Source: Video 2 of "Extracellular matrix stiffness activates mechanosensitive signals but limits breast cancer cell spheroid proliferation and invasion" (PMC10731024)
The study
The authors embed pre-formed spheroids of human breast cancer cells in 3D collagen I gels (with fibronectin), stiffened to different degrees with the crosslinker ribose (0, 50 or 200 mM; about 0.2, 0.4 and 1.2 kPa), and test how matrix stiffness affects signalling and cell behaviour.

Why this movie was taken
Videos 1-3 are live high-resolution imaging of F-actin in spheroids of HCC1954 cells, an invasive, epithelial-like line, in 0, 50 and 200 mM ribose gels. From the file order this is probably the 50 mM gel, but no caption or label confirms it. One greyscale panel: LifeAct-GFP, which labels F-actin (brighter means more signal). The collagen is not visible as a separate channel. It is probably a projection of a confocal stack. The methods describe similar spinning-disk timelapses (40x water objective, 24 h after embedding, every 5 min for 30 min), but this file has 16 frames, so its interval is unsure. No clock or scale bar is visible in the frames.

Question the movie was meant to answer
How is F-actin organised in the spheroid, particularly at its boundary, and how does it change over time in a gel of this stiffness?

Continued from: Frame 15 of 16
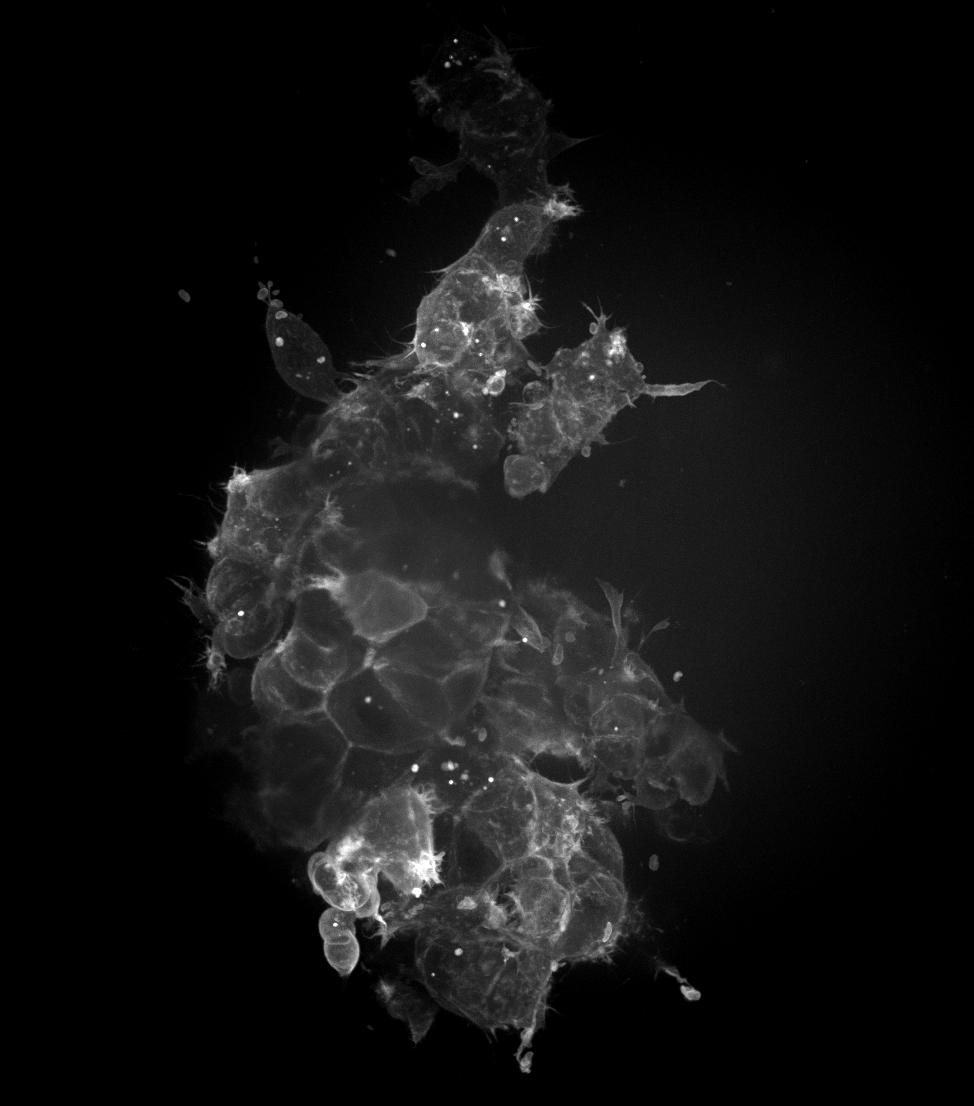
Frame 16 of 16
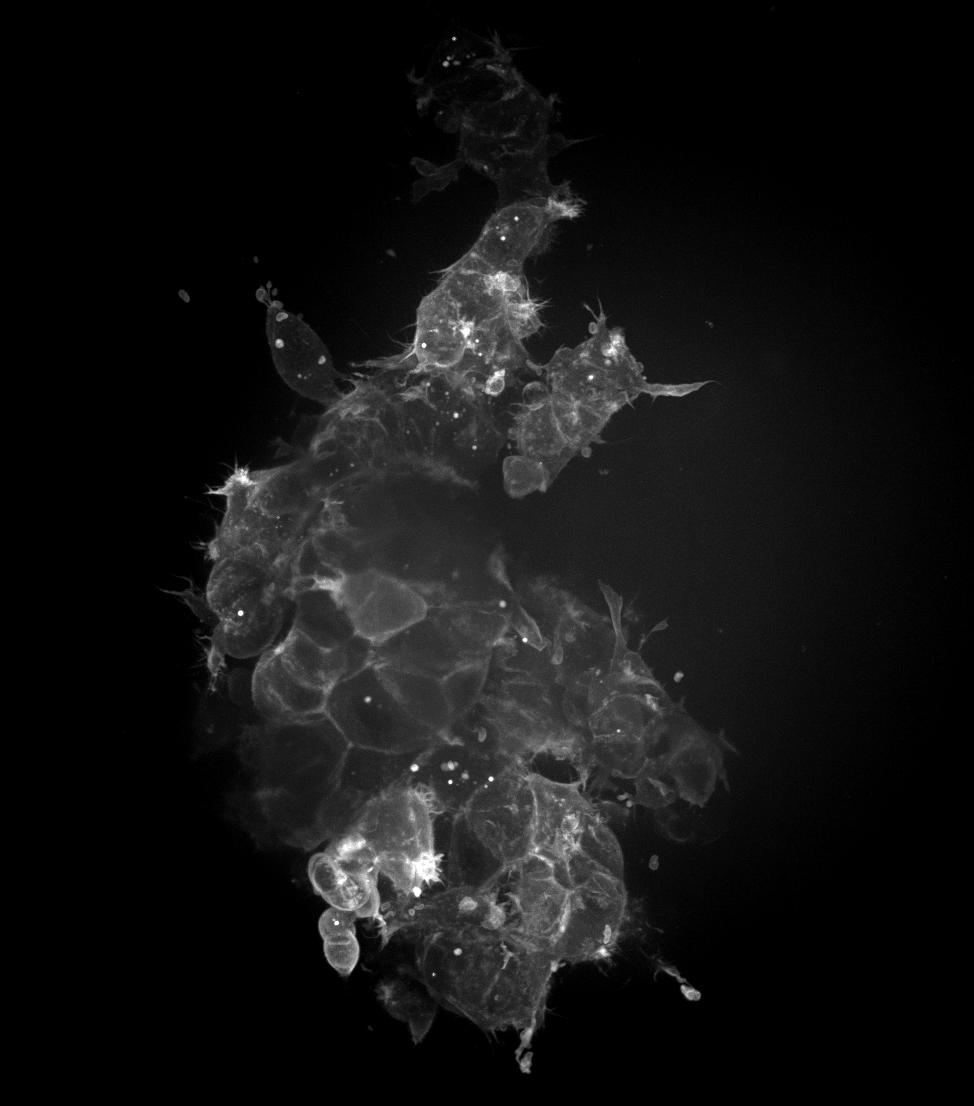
The spheroid ends with boundary cells still rebuilding surface actin while their neighbours stay connected. On the mesh-covered lobe, the rounded contour persists and a small focus at its edge grows into a star-shaped cluster, which makes a passing bleb less likely. The compact focus on the lobe's outer side splays into a spiky tuft, perhaps as filaments become bundled. The side lobe's corner focus also persists and sends a longer spike into the gel, while the long spike on the neighbouring lobe loses a little of its thin, curved tip but otherwise holds. The central gap narrows as actin-rich edges close in around it.

Inside, the band left by the junctional pulse fades further and the nearby tuft loosens, but the packed cells keep their contacts.

Across the movie, rapid local turnover on a stable multicellular framework yields repeated probing, much of which is withdrawn. The upper tip cell is the clearest exception: bright bodies in its front end up about a third of a neighbouring cell's width farther into the gel. The elongated cell's front, in contrast, has moved back. Matrix resistance or unstable adhesion could limit the advance, but one gel over a short, uncertain interval cannot show that stiffness is the cause.

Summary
This HCC1954 spheroid keeps a stable multicellular framework while its cells continually rebuild actin at the matrix face. Times are frame numbers, because the interval is unsure. Interior cells hold mostly thin cortical F-actin along shared borders, with dense actin at a few sites, and boundary cells carry spikes, meshwork and dense patches (frame 1). The elongated cell loses most of its branched front by frame 3 and its side branch in frames 6-7, and its front moves back, ending as a smooth spindle with knobs left in the gel. Dense foci form at the upper neck and side lobe by frames 4-5, then loosen or fade by frame 9. The upper tip cell extends spikes in frames 6-7; these are gone by frame 11, but its front keeps advancing slightly, about a third of a neighbouring cell's width by frame 16, and a broad side protrusion lasts from frame 11. An interior vertex focus is present in frames 1-3 and returns at the same place in frames 12-14 before spreading along a border by frame 15. The side lobe's corner likewise bursts in frames 5-8 and 13-16. Assembly, disassembly and probably myosin pulling drive this turnover, with cell contacts and collagen anchorage perhaps holding the overall shape. Apart from the tip cell, no clear net invasion occurs.

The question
Partly answered. F-actin organisation is clear: interior cells have continuous, mostly thin border actin, whereas boundary cells have uneven spikes, tufts and bright patches (frames 1, 5, 16). Its dynamics are also clear in kind: boundary protrusions extend and withdraw locally (frames 1-7 and 7-11), foci are transient (frames 4-9) and some return to the same site, and a few structures, such as the long spike and the lower lobe's brightest edge, persist. Interior actin pulses too (frames 1-3 and 12-15), so turnover is not purely peripheral. The movie cannot give rates, forces or adhesion, nor tie this behaviour to stiffness: the gel is inferred and collagen is unseen. In the companion Video 3, probably the 200 mM gel, the spheroid keeps a much more compact, even outline with short tufts. Video 1, probably 0 mM, has isolated cells beside a large mass that the field cuts off. The contrast with Video 3 fits an effect of stiffness on outgrowth, but one unlabelled spheroid per condition cannot establish it.

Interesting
1. The elongated cell's withdrawn branches leave knobs in the gel; one, cut off by frame 6, stays near the same place to the end. They could be retraction-fibre remnants or migrasome-like bodies. In cultured migrating cells, migrasomes grow on the tips or intersections of retraction fibres at the cell rear and are anchored by integrins (PMC5674152); here the knobs come from a withdrawing front. The stranding is clear, their identity uncertain. Test with tetraspanin-4 and integrin labels plus collagen reflection.

2. The lower lobe changes from a spiky mesh with patches (frame 1) to cells outlined by continuous borders (frames 13-16). Its cells may be strengthening contacts and shifting actin from protrusions to junctions. I am moderately sure of the change, less of the cause, since a small focus shift could expose deeper borders. Test with E-cadherin imaging in full z-stacks, with and without cadherin blockade.

3. The rounded cell beside the lower lobe moves its dense actin from the outer edge inward (frames 3-6) and then keeps bright, folded actin inside its outline, while the beaded protrusion below it loses its tail and becomes a compact, partitioned body (frame 16). This could be cell-in-cell engulfment, blebbing or early death. Confidence is low. Test with membrane and nuclear labels, a caspase reporter and ROCK inhibition.

